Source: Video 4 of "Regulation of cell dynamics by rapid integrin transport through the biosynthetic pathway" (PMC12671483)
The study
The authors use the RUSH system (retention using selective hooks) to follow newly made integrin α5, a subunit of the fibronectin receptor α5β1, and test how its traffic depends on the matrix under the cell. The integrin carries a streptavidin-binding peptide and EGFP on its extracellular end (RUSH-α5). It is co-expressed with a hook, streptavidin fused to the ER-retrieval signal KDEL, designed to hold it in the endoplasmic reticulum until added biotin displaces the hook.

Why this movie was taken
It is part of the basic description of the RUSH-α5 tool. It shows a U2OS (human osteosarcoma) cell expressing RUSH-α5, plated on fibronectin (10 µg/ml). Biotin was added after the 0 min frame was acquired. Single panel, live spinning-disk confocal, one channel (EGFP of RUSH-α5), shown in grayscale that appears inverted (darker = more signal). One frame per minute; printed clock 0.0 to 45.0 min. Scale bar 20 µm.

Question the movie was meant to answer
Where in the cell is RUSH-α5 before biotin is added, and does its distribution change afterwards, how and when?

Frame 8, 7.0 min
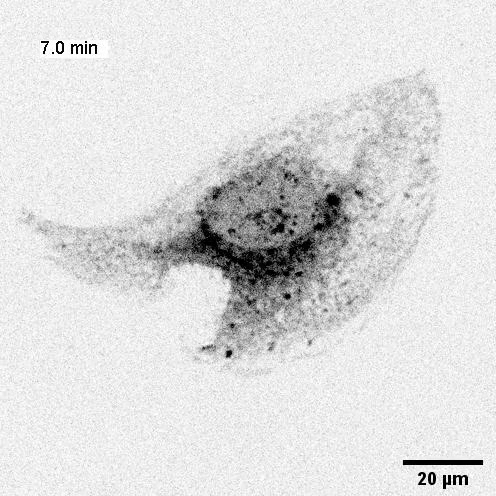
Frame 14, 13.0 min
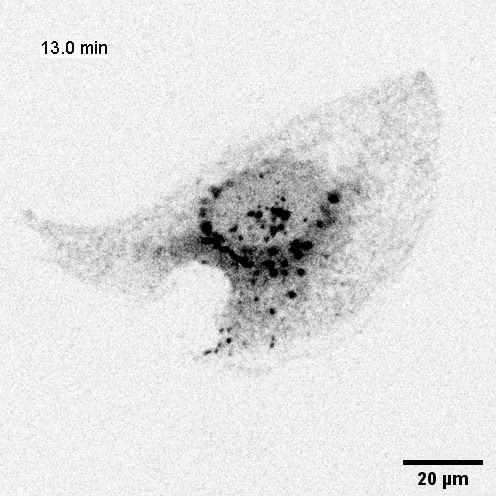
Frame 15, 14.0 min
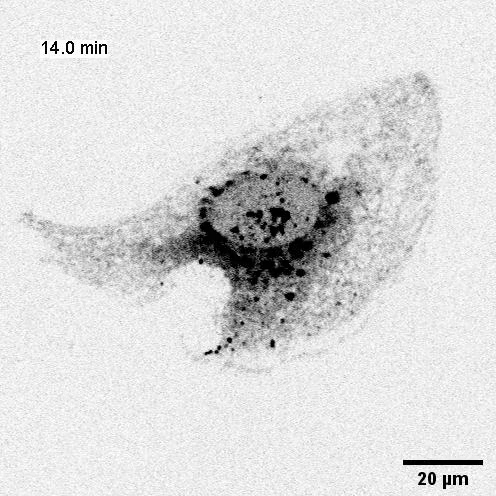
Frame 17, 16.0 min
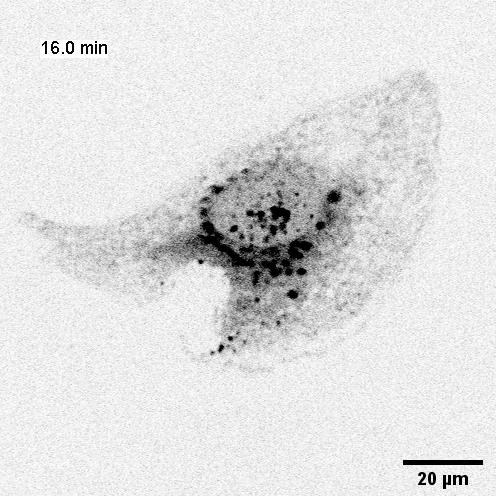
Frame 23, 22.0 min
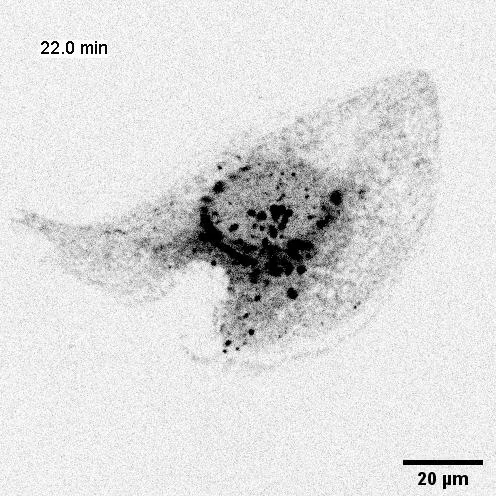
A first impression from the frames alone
Bright α5 puncta build up at a far cell edge before the Golgi has clearly filled. Seen: small puncta are present near the rear corner at 6 min and intense at 7 min. They form a short string along the edge by 9-12 min, while the juxtanuclear elements are still separate clumps. They sit roughly 20 µm from the nucleus, at the very margin, and outlast many other puncta. Known: peripheral ER exit sites light up early in RUSH and are usually scattered, and their cargo moves inward to the Golgi. Inference: clustering at one edge could be ordinary exit sites in an ER-rich corner. It could also be α5 sent to the periphery directly from the ER or ERGIC without crossing the Golgi. Early timing plus edge position makes this the best bypass candidate in the movie, but one cell without markers cannot establish it.

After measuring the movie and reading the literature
Early integrin spots retreat with the trailing edge
In one cell, minutes after release from the ER, newly made integrin collects in a cluster of bright spots at one retracting rear corner, but the spots slide inward with the receding cytoplasm and no lasting surface signal appears outside them, so they look more like ER-exit or early-Golgi structures than direct delivery to the edge.

What is untested comes first. No compartment marker, surface label or block exists in this movie, so the identity of the puncta is inference, and everything here is one cell.

The first reader saw something real. Bright α5 puncta appear at the rear corner between 5 and 9 min and form a string by 11-15 min. From 7 to 20 min, 58 of 133 bright peripheral detections fall in 3.7% of the peripheral area; the share runs from 20% to 72% across thresholds, and the top windows in the periphery all cover this lobe. These are repeated detections of 8 linked tracks.

Direct delivery to the edge is not supported. The timing is not special: perinuclear clumps were already rising at 5 min, before the corner, although the corner completed its rise about 1-1.5 min sooner. The puncta are not at the outermost margin; a faint, nearly stationary contour lies several µm beyond. They move inward: 7 of 8 corner tracks end nearer the nucleus, against 8 of 26 elsewhere, with parallel tracks in the kymograph. The rim outside falls from 18.8 to 8.2 grey levels while the right tip and top edge double or triple. The paper's Fig 3D appears to show this same cell and labels the adjacent flank as retracting.

Measurements against my reading: one corner track moved outward; the concave flank rose from 23.0 to 34.2 grey levels by 23-25 min; the lower lamella rose slightly and fell again. A small local delivery is therefore not excluded. ER amount does not account for the cluster. The Video 9 overlap test cannot be used, because colour bleed would give the same answer.

The simplest account is exit sites, ERGIC or early-Golgi elements in a withdrawing ER tongue. Nearest opened paper: stable COPII sites on peripheral ER that can slide with tubules and concentrate RUSH cargo. What remains new is only their concentration at one retracting corner, in one cell.

The source paper argues for Golgi-bypassing α5 delivery at protrusions from other experiments, and nothing here contradicts it. It does not describe this cluster in the passages read, and Fig 1B skips the build-up. Its puncta were compared with PDI and GM130; I saw no exit-site or ERGIC marker, so pre-Golgi identity of some early puncta remains open. Early puncta also appear in the CD59 panel on collagen. Sec31, ERGIC-53 and surface anti-GFP at 5-15 min would decide it.

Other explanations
1. Golgi-bypass carriers delivering α5 to this edge (about 12%). For: early timing, small flank and lamella rises, the paper's bulk evidence for bypass. Against: 7 of 8 tracks inward, outer rim falls, retracting site; the paper finds early recruitment at protrusions, not retracting areas.
2. Bypass carriers held here and docking elsewhere or out of plane (about 8%). For: not excluded at 1 frame/min in one plane. Against: one corner-region spot travelled nucleus-ward at 35-37 min (1 event).
3. Endosomes or retraction-linked structures holding α5 leaked to the surface before biotin (about 10%). For: retracting edge, clustering beyond ER signal. Against: no bright corner spots before 5 min. Untested.
4. Early surface adhesions (about 3%). Against: round and moving, unlike elongated adhesions elsewhere after about 27 min.
5. Artefact: focus, drift or display (about 2%). Against: many successive frames, small drift.

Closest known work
Nearest, opened: PMC7390636. COPII sites on peripheral ER are stable and sometimes move several µm with ER tubules (COS-7, HeLa, U2OS); RUSH cargo concentrates at them, then leaves in carriers toward the perinuclear region. Same kind of behaviour. Left as new: concentration at one retracting corner and inward movement of α5 puncta, in one cell, without markers.
Opened: PMC12671483 (source). Same cargo and early peripheral puncta, read as Golgi bypass toward protrusions; rear cluster not described.
Opened: PMC6605799. RUSH cargo exocytosis near focal adhesions by RAB6 post-Golgi carriers; a later step.
Not opened: PMC5220342 (listing). Sec16A is needed for GRASP-type bypass of CFTR, so an exit-site marker alone would not rule out bypass.
Searches 29 and 37 listed no paper on exit sites clustering at a trailing edge.

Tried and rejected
Noise, drift and repeated frames as the cause. A low-threshold whole-cell spot map picked up ER texture; thresholds 35-100 are reported instead. ER richness alone as the cause of clustering came out against (r=0.33). ER overlap in Video 9: 126 of 126 puncta detections at 5-12 min fell on ER-positive pixels against 64% of random points, but bright α5 looks white in the merge, so colour bleed or compression would give the same result; rejected as evidence for exit sites. Single-track fates carry little weight at 1 frame/min; the kymograph is the check. True ER retreat and cargo depletion cannot be separated with one channel.

